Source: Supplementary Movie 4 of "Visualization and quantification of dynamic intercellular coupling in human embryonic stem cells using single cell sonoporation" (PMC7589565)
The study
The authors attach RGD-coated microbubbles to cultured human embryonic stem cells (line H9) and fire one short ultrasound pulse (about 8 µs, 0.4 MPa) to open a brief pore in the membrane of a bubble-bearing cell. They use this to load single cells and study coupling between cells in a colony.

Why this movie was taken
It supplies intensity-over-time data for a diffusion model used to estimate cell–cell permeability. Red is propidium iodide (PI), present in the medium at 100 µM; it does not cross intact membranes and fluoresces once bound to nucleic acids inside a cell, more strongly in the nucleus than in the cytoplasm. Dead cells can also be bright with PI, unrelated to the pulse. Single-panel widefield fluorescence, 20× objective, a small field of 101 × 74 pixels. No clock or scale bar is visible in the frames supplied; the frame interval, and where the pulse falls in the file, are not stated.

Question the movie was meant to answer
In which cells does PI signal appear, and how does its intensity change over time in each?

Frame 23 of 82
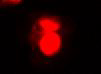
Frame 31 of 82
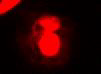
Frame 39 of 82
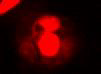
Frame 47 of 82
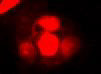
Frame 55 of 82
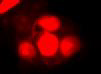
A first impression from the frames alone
Neighbour filling starts late and speeds up before slowing, although the source loaded almost at once. Seen: the loaded pair is bright by frames 21-24, yet the flanks are only faint haze at 31-33. They rise fastest around 39-63, by the notes' wider-view reading, then slow. Established: simple transfer from a promptly filled, constant source through fixed channels into a linear recipient should be fastest early, when the difference is largest. Inference: a lag with acceleration suggests an extra step. Dye may be buffered on RNA in the donor and recipient cytoplasm before reaching DNA, the donor's free PI may rise slowly as dye leaves RNA, or junctions may be partly closed at first (for example by calcium entering through the pore) and reopen as the membrane reseals. The last would be the most novel. Any permeability fitted with a one-step model would absorb this delay.

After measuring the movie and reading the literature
Neighbours brighten late; closed junctions not needed
After one human stem cell is loaded with a red dye, both of its measured touching neighbours brighten slowly, then faster, then slower; the authors' own plotted curves show this, and ordinary delays in filling, moving and binding the dye could explain it, although the cause was not tested.

When one stem cell is opened by a bubble, dye floods it and passes to the cells beside it. The first reader saw both flanking neighbours brighten late, speed up and then slow, and asked whether the junctions were shut at first. No test of cause is possible here: there is no blocker, non-binding dye or calcium record of these cells.

The speeding up is real in 2 of 2 flanks of this one event. Second-half slope exceeds first-half slope by 1.6-2.6 times, and still by 1.3-1.4 when the count starts at frame 30, after most donor filling. Two parts of the description are display effects: flanks clip after about frame 53, and the donor looks full by frames 21-24 because it clips too. The authors' count curve has the donor at 90% only by about 44 s.

Figure 5C is this experiment unclipped. Both neighbours show a quick small step, a shallow stretch, acceleration and slowing. The donor's slow filling explains part: residuals fall from 83 to 36 and from 99 to 62 counts. An extra pool takes them to 9 and 14. Figure 5D shows the misfit for the right cell. The text does not discuss it.

Where does the extra delay sit? Movie S3 gives the clearest hint. Its one donor nucleus lags with no junction in the way, and in its one recipient the half-rise moves outward from 57 to 134 s while the cytoplasm is already slowing. That fits slow movement and binding inside cells. In the movie at issue the same normalised test finds no front: half-rise is 114-124 s across the right flank and 98-114 s across the left. That counts against simple spread across the flanks, and the paper's diffusion equation also peaks too early, at 7-50 s. A binding or entry step before DNA must be assumed. Across S1, S3 and S5, 22 of 28 judgeable spots accelerate and 6 do not.

Slowly reopening junctions fit equally well and calcium gating is known. Against it, the two junctions of one donor need unlike recovery times, and in Figure 8 calcium appears in other cells by about 20 s while the opened cell's calcium later climbs again. This is indirect; I give it 10% as a rival, 8% as a novel finding.

Verdict: a real lag, already plotted by the authors, exaggerated by clipping, probably ordinary delays in series. What remains is a caution that a one-step fit misses the early curve.

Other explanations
1. Display or clipping only (about 8%). For: clipping makes the source look instant and produces the movie's flattening. Against: the lag persists in unclipped Fig. 5C, 2 of 2 neighbours.

2. Slow donor loading alone (about 10%). For: about 21 s mean delay; acceleration ratio falls to 1.3-1.4 after frame 30. Against: donor flat after about 100 s while cell 3 accelerates to about 200 s; residuals 34 and 43 even with free gain.

3. Junctions partly closed by entering calcium, then reopening (about 10%). For: a rising-permeability fit is as good as two pools (AICc 81.3 v 78.4 for cell 2; 89.6 v 91.8 for cell 3); calcium/calmodulin gating is reversible; the absence of a spatial front in the flanks suits a limited supply. Against: fitted recovery times differ, 180 and 395 s, for two junctions of one donor (weakly constrained fits); the S3 donor nucleus lags without a junction; in Fig. 8, a different calcium experiment, several other cells show calcium by about 20 s and the sonoporated cell's ratio falls within about 30 s but then climbs again to about 200 s, which does not suit steadily reopening junctions. Calcium waves may use other messengers, so this is indirect.

4. Donor free dye rising as it leaves RNA (about 7%). Not separable here.

5. Unlisted or mixed (about 5%).

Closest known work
Nearest opened: PMC7589565 (source paper; text and five figures). Same cells and same curves; it plots the lag and models recipient diffusion but does not comment on the lag. What is left over is only the remark that the neighbour curves depart early from the one-step model.

PMC7014422 (opened, passages only): review of calcium-calmodulin gating; in lens cells, calcium rising from about 110 to 400 nM cut Lucifer Yellow transfer, which resumed when calcium fell. Same idea as closing and reopening; differs in cells, stimulus, and in measuring coupling and calcium together.

PMC10598858 (not opened; abstract): calcium-dependent rapid uncoupling of astrocytes under brief metabolic stress; other cell and trigger.

PMC3819673 (not opened; abstract): tracer assays take minutes to reach few cells; abstract does not treat a lag.

PMC12663178 (not opened): distance-dependent propidium uptake after one bubble event, in bacteria, no junctions.

My searches returned no paper analysing a propidium lag in recipient nuclei; this is limited to openly licensed titles and abstracts.

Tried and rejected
Late slowing from movie pixels: rejected, clipped. A dye front crossing the flanks in this movie: suggested by fixed thresholds, rejected after normalising for amplitude; the same normalised measure does find a front in the S3 recipient, so it can detect one. One-step models with instant source, true source and free gain: rejected by residuals. Telling an extra pool from changing permeability by curve shape: failed, AICc favours each once by 2-3. Lag against cell order in S1 and S5: not attempted, because first-order and second-order cells and donors were not assigned; spots are automated and the S3 count includes its donor. Spots that did not accelerate: S1 spots 5 and 7, S5 spots 3, 12, 15, 21; some may be loaded cells or glare, not checked. The areas below and upper right of the donor rise early and level off by about frames 34-39 with no acceleration, as donor cytoplasm or glare would. S2 not measured: drifting debris and many dead cells. Searches found no direct match.

